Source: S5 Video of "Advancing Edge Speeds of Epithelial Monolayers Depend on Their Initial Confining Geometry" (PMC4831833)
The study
The authors grow MCF7 (human breast cancer epithelial) or MDCK (control epithelial) cells to confluence inside circle, square or cross-shaped openings in a PDMS stencil on collagen-coated plastic dishes. They peel the stencil off, film the cells, and measure motion by particle image velocimetry and cell tracking, to ask whether the confining shape influences migration.

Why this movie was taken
It shows MCF7 cells at one arm of the cross after release; the caption mentions no inhibitor. The paper calls the tip of an arm the vertex, its long edges the sides, and the place where arms meet the intersection. Phase contrast, 10X objective, single panel, no fluorescent marker; grey levels show cell outlines only. Images were acquired every 10 min; the interval between movie frames is not stated for this file. The printed clock runs from 00:00 to 48:00 hrs, with 00:00 taken as release. Scale bar 200 µm. Cyan text is a title and copyright overlay.

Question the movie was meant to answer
How do cells at different positions along the edge of the shape move over time after the constraint is removed?

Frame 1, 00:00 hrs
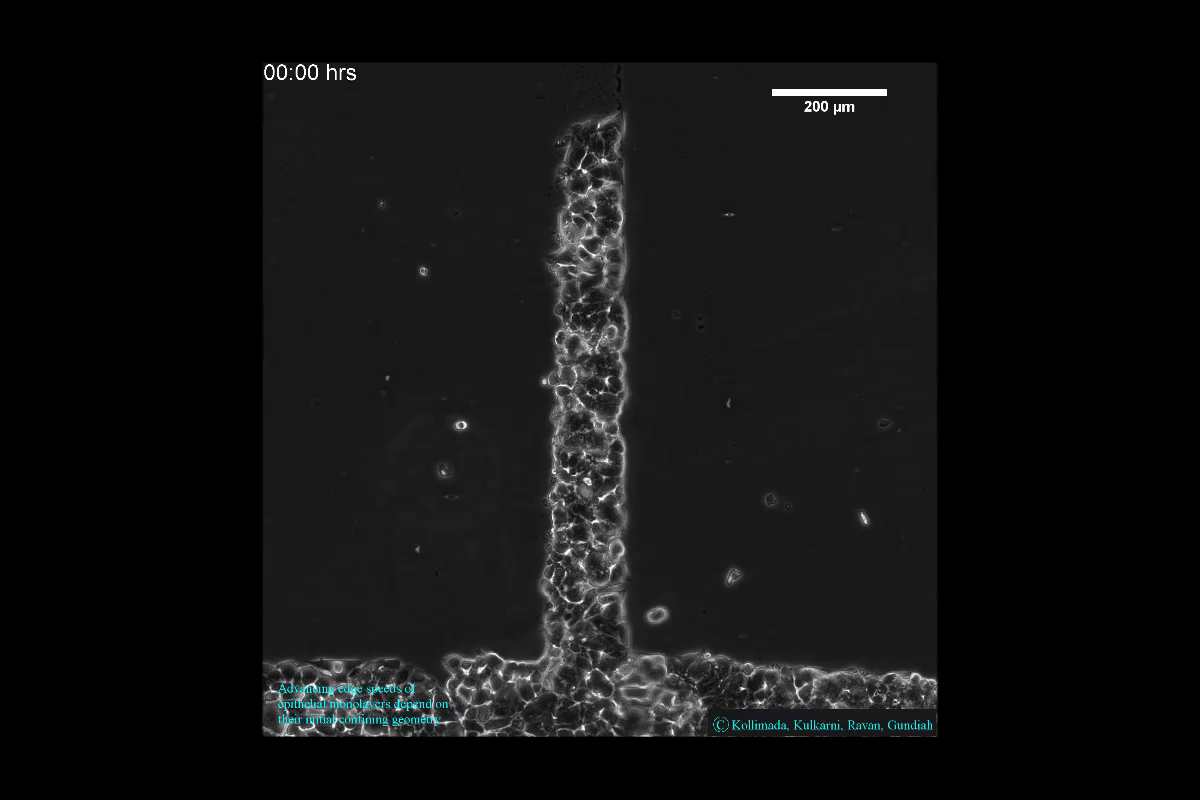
MCF7 cells, a breast cancer line that keeps its epithelial cell-cell adhesion, form a cohesive sheet here on collagen-coated plastic. In such sheets E-cadherin junctions generally couple each cell's actomyosin to its neighbours', while integrins grip the collagen. Until now the PDMS wall has blocked spreading. Its removal gives border cells free substrate, and in other epithelia such cells respond by extending Rac- and Arp2/3-driven lamellipodia and pulling on the cells behind, while crowding and division can push from within. The experiment asks whether position alters this response: vertex cells have free space on three sides, side cells on one, and cells at the intersection corners face a concave gap that two edges can close together.

At release the sheet still holds the stencil's shape. The arm is only about 120 µm wide, a handful of cells across, and roughly 0.9 mm long, with nearly straight sides and sharp corners where it meets the neighbouring arms. The cells are compact and tightly packed, and their bright phase borders suggest thick, rounded margins. Few broad, flat protrusions are visible, so outward migration has barely begun. A faint track continues past the vertex, probably stencil imprint that cells never filled or were peeled from. The few scattered bodies outside are isolated cells or debris.

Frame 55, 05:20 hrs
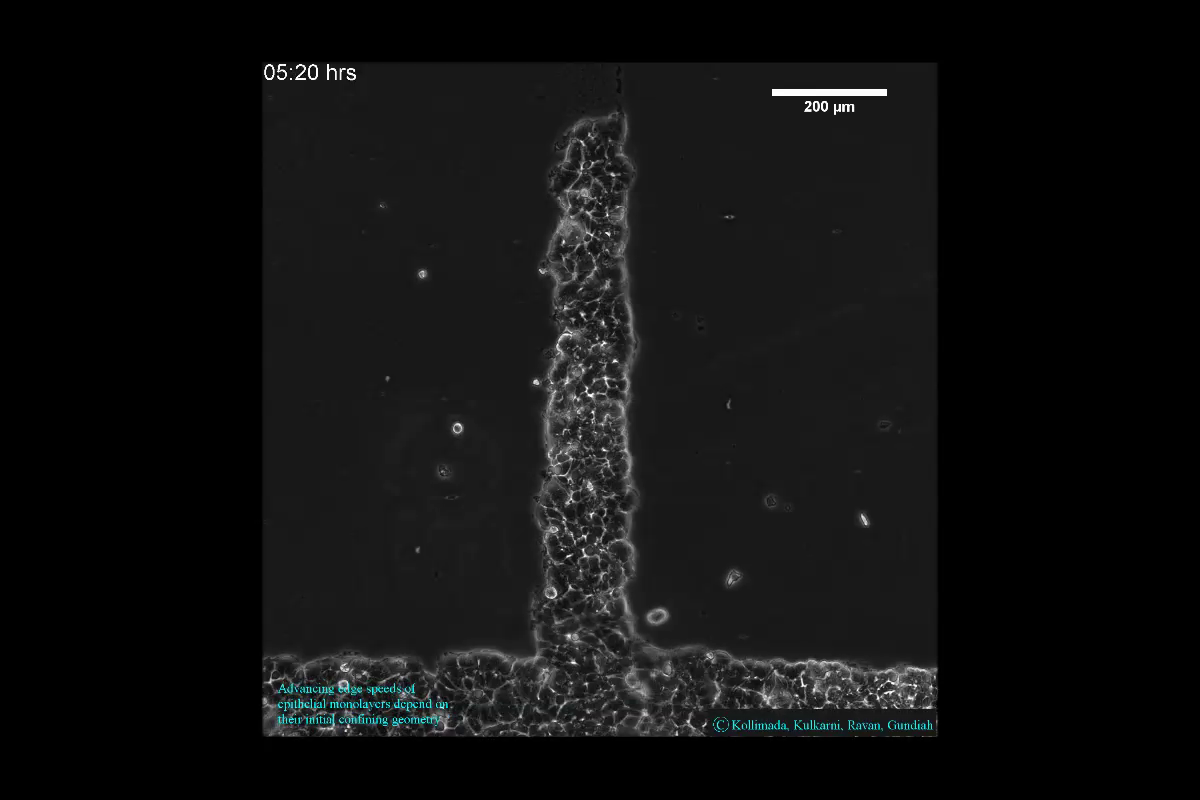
The border cells have begun to spread onto the free collagen, slowly and as a joined sheet. Both sides of the arm have moved out by roughly 10 µm, about half a cell width, widening it from about 120 to 140 µm, or some 2 µm per hour per side. A thin, smooth rim now fringes much of the border, consistent with low lamellipodia, and shallow bulges suggest that some groups of cells advance ahead of their neighbours. The clearest pair sits on both sides just behind the vertex. No cells break away, so cell-cell adhesion is probably holding the front together.

The vertex itself has neither lengthened nor clearly rounded: it keeps its slanted end and pointed corner despite its extra free space. Near the intersection, cells have largely filled a notch in the adjoining arm's edge, while the corners remain well defined.

Inside, the thick bright borders have become a finer mesh, suggesting that cells are flattening and tightening their contacts, although a focus change could contribute. Spreading alone could explain this early widening; division need not be involved. The rounded cells at the margin may be mitotic, dying or loosely attached.

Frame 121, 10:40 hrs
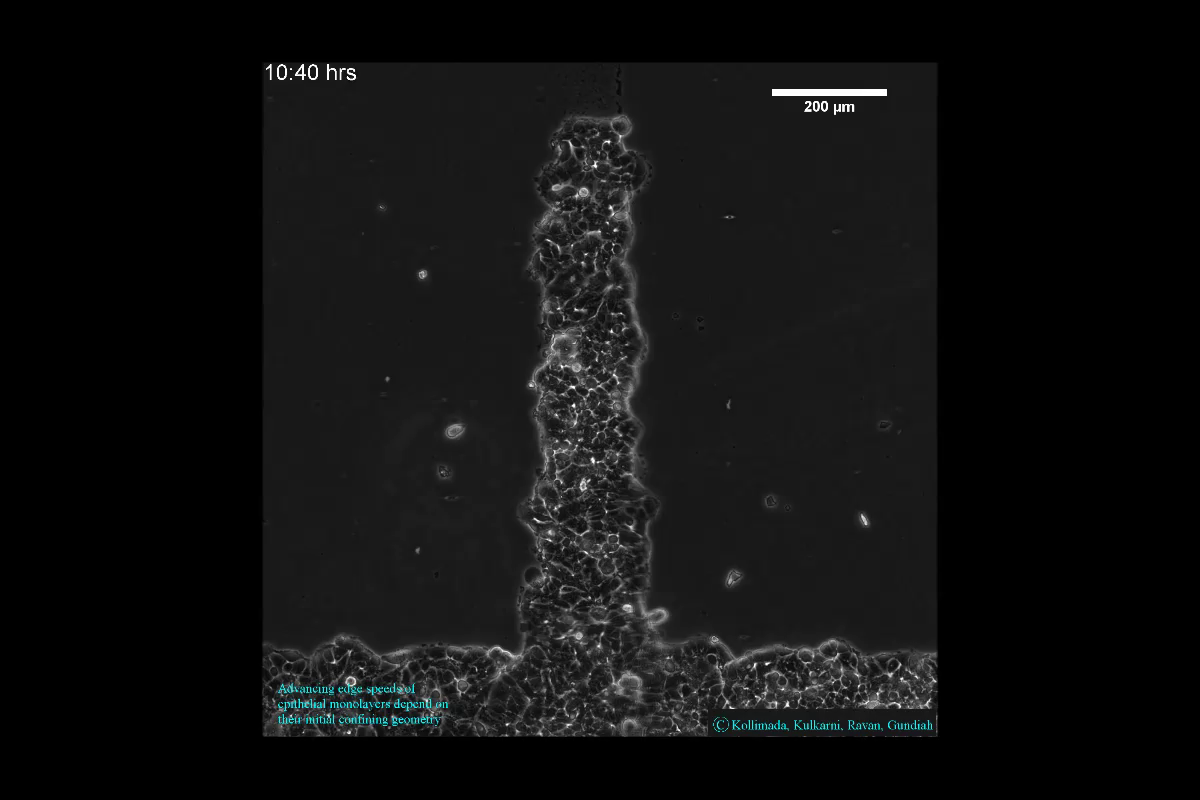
The sheet keeps spreading outward as one unit, but the front is becoming uneven. The middle of the arm has widened from about 140 to 170 µm, nearly 3 µm per hour per side against about 2 before. The portions nearer the intersection and just behind the vertex have reached about 185-240 µm, in places twice as fast. Lobes several cells wide lead there, without single cells escaping, so groups probably share traction through their junctions.

Near the intersection, many cells now lie stretched across the arm, in line with its widening. This fits border cells pulling on followers, though outlines alone cannot exclude pressure from crowding behind.

The vertex has rounded into a broader, blunter end but gained almost no length, so free space alone does not make it lead. The adjoining arms have advanced about 15-20 µm. At one corner, the front has reached a previously isolated cell, which now touches the sheet. Another isolated cell has spread and elongated nearly in place, showing that spreading itself needs no neighbours.

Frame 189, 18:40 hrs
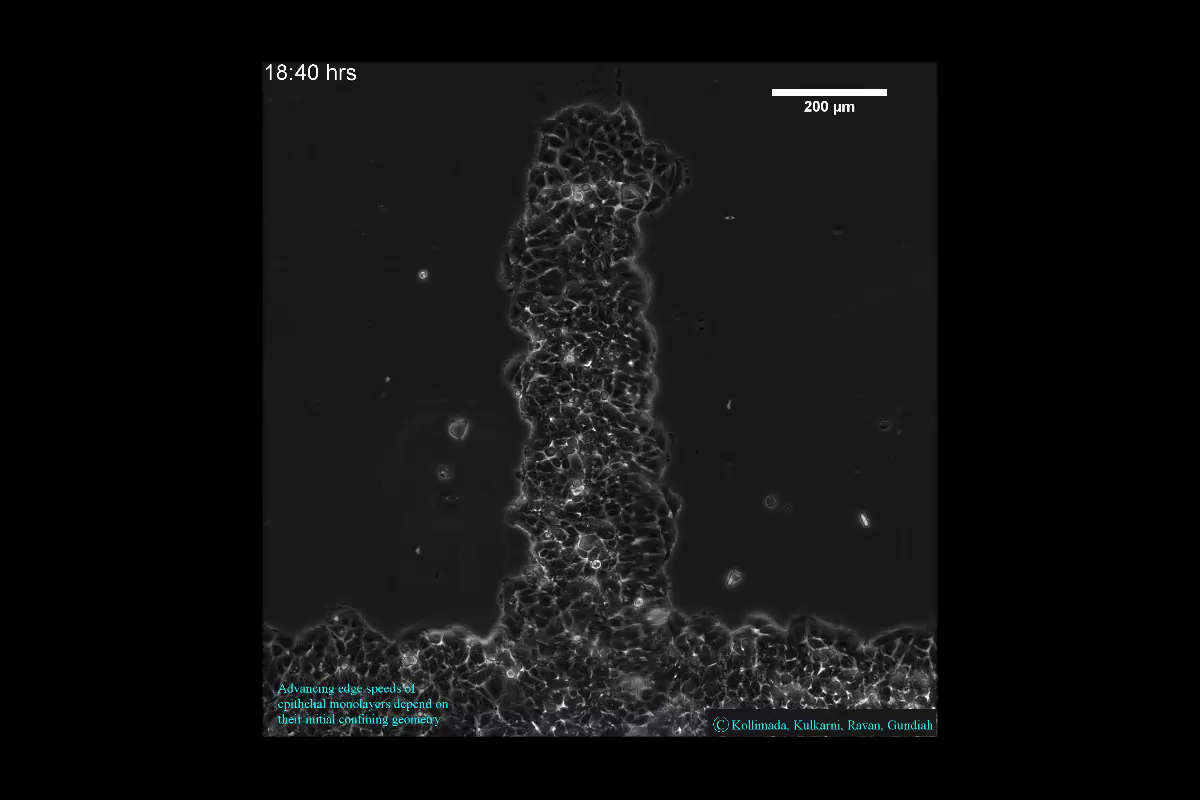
The whole sheet has sped up, and how fast its cells move still depends on position. The middle of the arm has widened from about 170 to 240 µm, roughly 4 µm per hour per side, compared with 2-3 before. The adjoining arms have advanced about 30-45 µm. A lobe just behind the vertex leads at about 8 µm per hour, its cells elongated and fanned outward, still joined to the sheet.

Vertex cells have become broad and thinly outlined, while mid-arm cells stay small and bright-bordered. Cell spreading therefore probably supplies much of the new area at the tip, which has gained only about 20 µm in length. Near the intersection, cells several rows behind one side now lie stretched toward the free edge, strengthening the case that tension passes through junctions, although traction was not measured.

The sheet has overtaken rounded bodies at its base. Isolated cells outside change shape but barely move, so sustained advance here belongs to the connected sheet.

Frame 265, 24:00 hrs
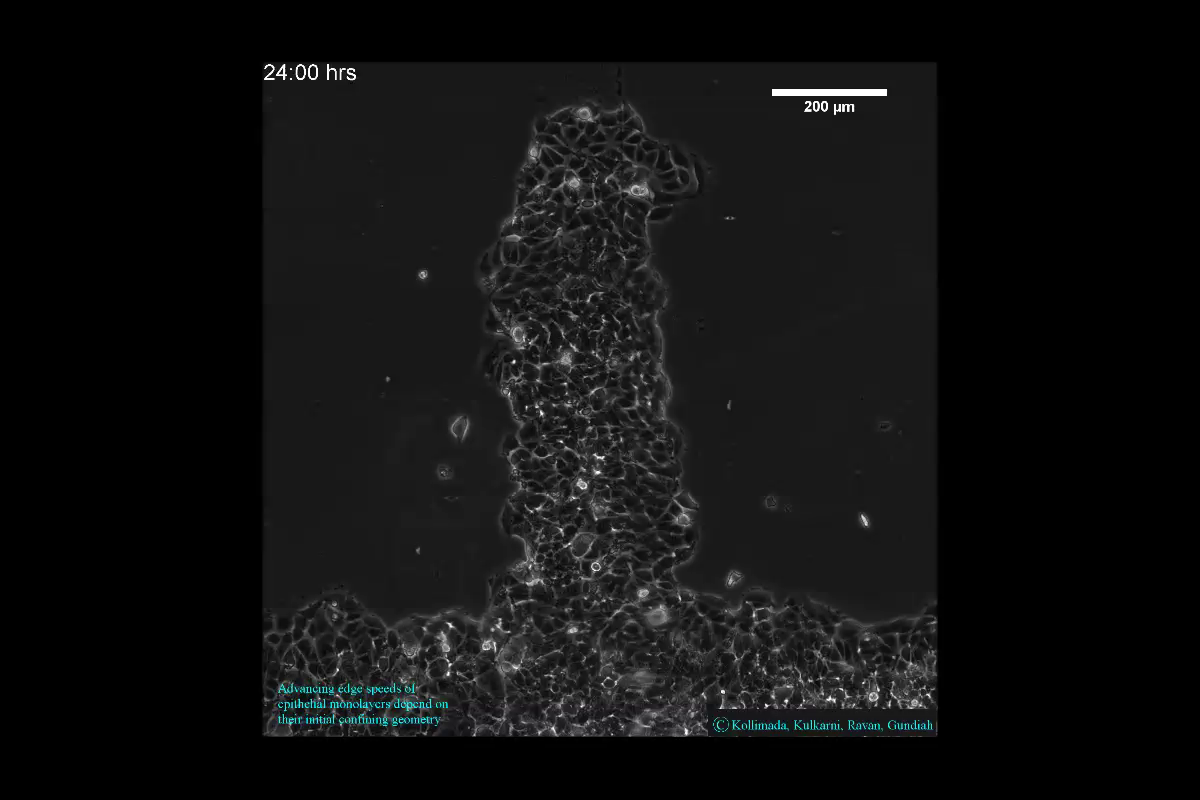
The sheet keeps advancing, but the fastest positions have shifted. The left side below the vertex now leads at about 8 µm per hour, while the opposite lobe slows from about 8 to 5. Leadership therefore seems to pass between groups of border cells, perhaps as local traction and crowding change. The middle of the arm widens by a further 40-65 µm, about 4-6 µm per hour per side, and the adjoining arms advance about 25 µm. The tip gains essentially no length, so the arm is growing sideways.

Near the intersection, many cells that were stretched toward the free edge are now broader and more polygonal, probably because their neighbours have rearranged or spread and relieved strain. Just above the opposite corner, small, bright-bordered cells remain in a lagging notch, which may reflect weak local protrusion.

More rounded, bright cells now sit in the sheet and along its border. Some are probably mitotic, so division may be adding cells, but none can be followed through division and death is also possible.

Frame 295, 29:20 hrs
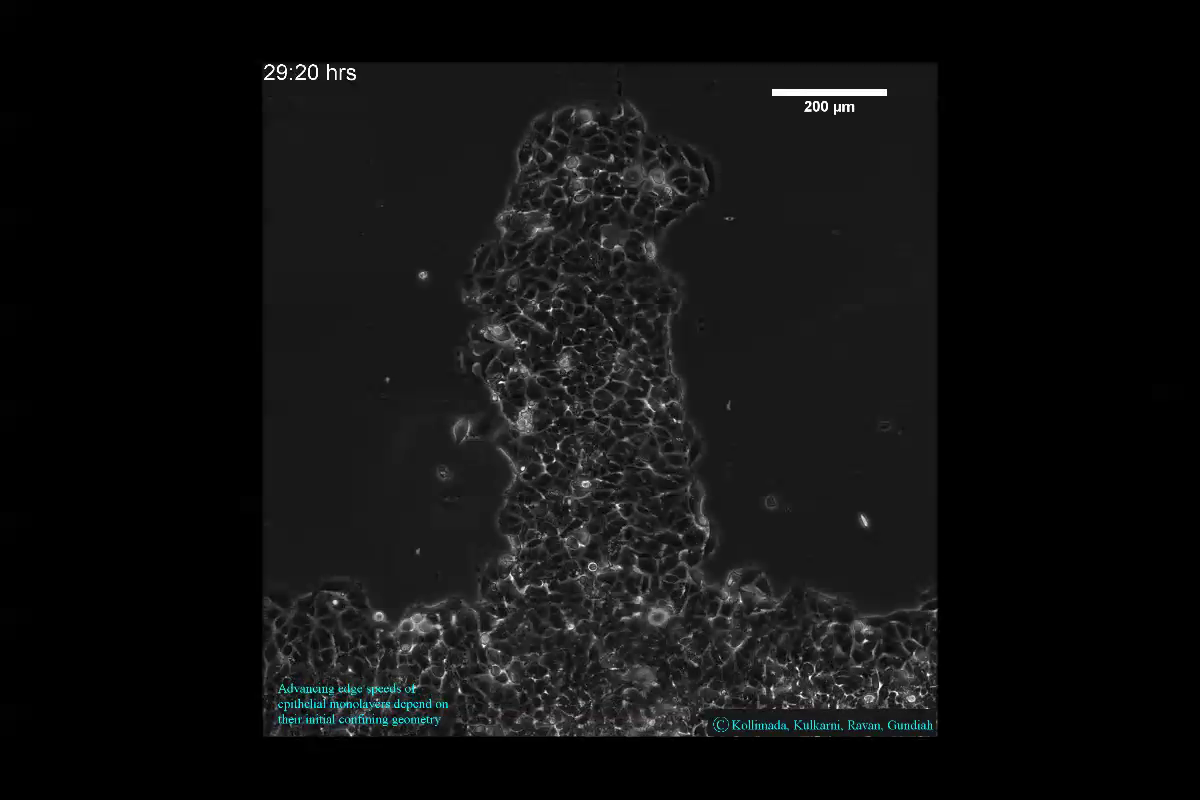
The arm keeps widening, but its two sides now behave differently. The right side advances as an almost continuous, smooth front at about 3-6 µm per hour, while on the left, border cells upstream of mid-arm push out at roughly 5-9 and a stretch just below them stops advancing. There the border has lost its thin protruding rim and become a smooth, bright line. A local loss of protrusion, perhaps with tension along a supracellular actomyosin cable, could explain this, though actin is not labelled. Since 26:40 a broad, very thin lamella has spanned the gap between the upper end of this stretch and the nearby isolated cell, probably bringing them into contact; which of the two extended it cannot be told.

The lagging notch above the left corner has partly filled, and the adjoining arm has reached the isolated body near the right corner. The tip still gains no length.

Many mid-arm cells now show larger, more polygonal outlines, so spreading has probably extended inward from the border. The new granular bright clump near the stalled edge may be dying or extruded cells.

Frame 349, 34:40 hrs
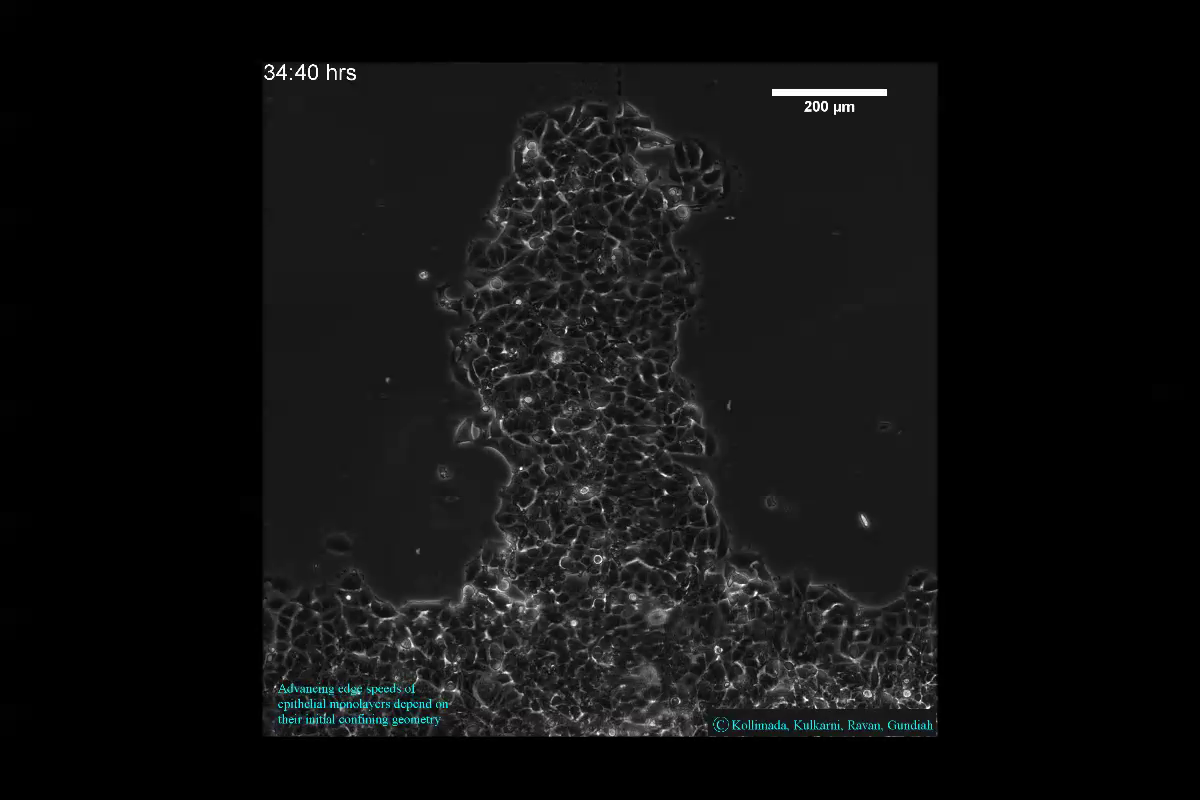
The border keeps advancing, but it is breaking into lobes separated by clefts, so neighbouring groups of cells now move semi-independently while staying joined. The lobe behind the vertex moves out another 25 µm or so (about 5 µm per hour). Its large cells are joined to the tip by thinly stretched cells, and the hollow beneath it fills at nearly 8. A new cleft splits the lower right side between two bulging groups, with cells beside it drawn out across the arm. The tip again gains almost no length.

On the left, the stalled stretch stays put as its upper neighbours close on the isolated cell across the thin lamella that linked them, turning it into a smooth concave arc. That shape fits a tense border anchored at both ends, possibly by an actomyosin cable. In other epithelial gaps, however, concave edges rich in such cables move forward faster (PMC4510701), so a cable alone does not explain the standstill; weak protrusion or poor local adhesion may matter more.

The granular clump has disappeared and the sheet there is intact, consistent with shed dying cells, although rounded cells re-spreading is possible.

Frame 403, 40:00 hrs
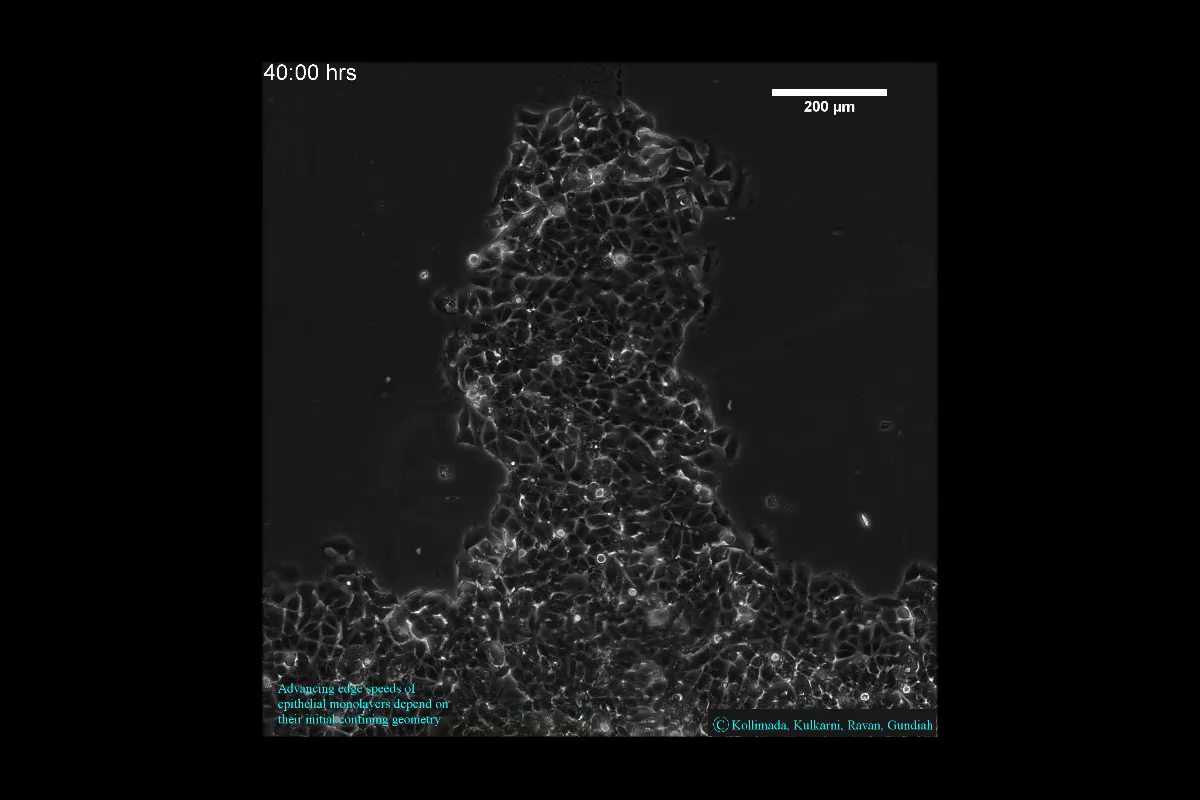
The sheet's spreading has slowed: it covers new substrate roughly a third more slowly than in the previous interval, and the middle of the arm widens by only about 1 µm per hour per side. Much of the advance now fills gaps between its groups of cells. The lower right cleft closes within about three hours of the last note, and cells there have become less stretched across the arm, so junctional strain has probably eased as the two fronts merged. Just above it, protruding border cells have moved out roughly 35-40 µm (about 7 µm per hour), while the notch higher on that side barely moves.

The lobe behind the vertex gains about 20 µm, mostly early, and the shoulder joining it to the tip fills in. The tip still hardly lengthens.

On the upper left, a patch of border draws back about 15 µm or more late in the interval, as a bright oblique band of stretched cells appears behind it. This suggests local contraction, though cell crowding could also brighten the outlines. The once-isolated cell is now part of the border, and the concave stretch beneath it becomes shallower as cells fill its upper part, while its deepest point stays nearly fixed.

Bright rounded cells within the sheet may be mitotic, but no division can be traced.

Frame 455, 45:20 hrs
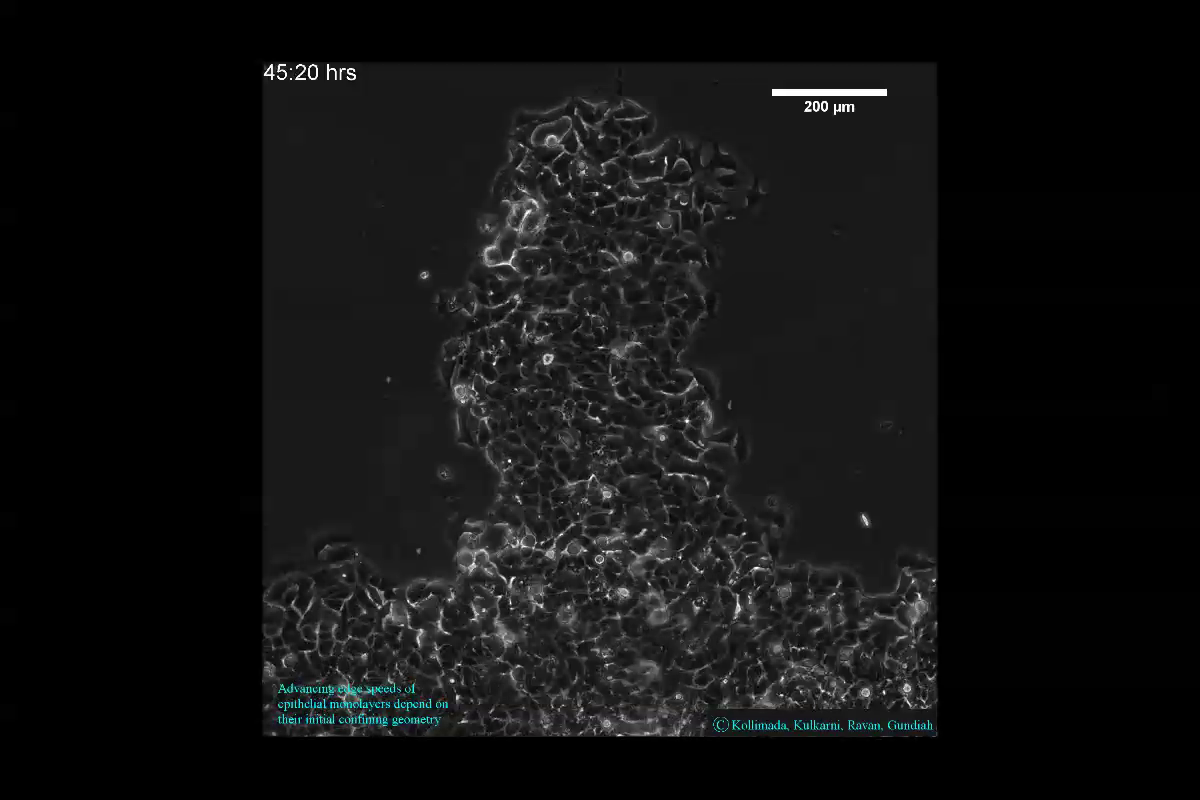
The sheet's advance is now strongest along the right side, while contraction and re-spreading reshape the left. The lobe behind the vertex moves out about 25-30 µm (roughly 5 µm per hour), and cells below the right-hand notch bulge out by a similar amount and begin to overhang it. Lower down, the border gains up to about 40 µm and closes on the isolated body near the corner. The tip still does not lengthen, and the adjoining arms slow to about 10-20 µm.

On the upper left, the oblique band of stretched cells gathers into a compact, thick-bordered cluster at a border that has drawn back. This favours local contraction or partial rounding over a mere change in brightness. At the left intersection corner, border cells bunch up and open a small cleft by 42:40, then refill it by 45:20, so such retractions can reverse, probably through renewed protrusion. The concave stretch's deepest point has moved out only about 15 µm.

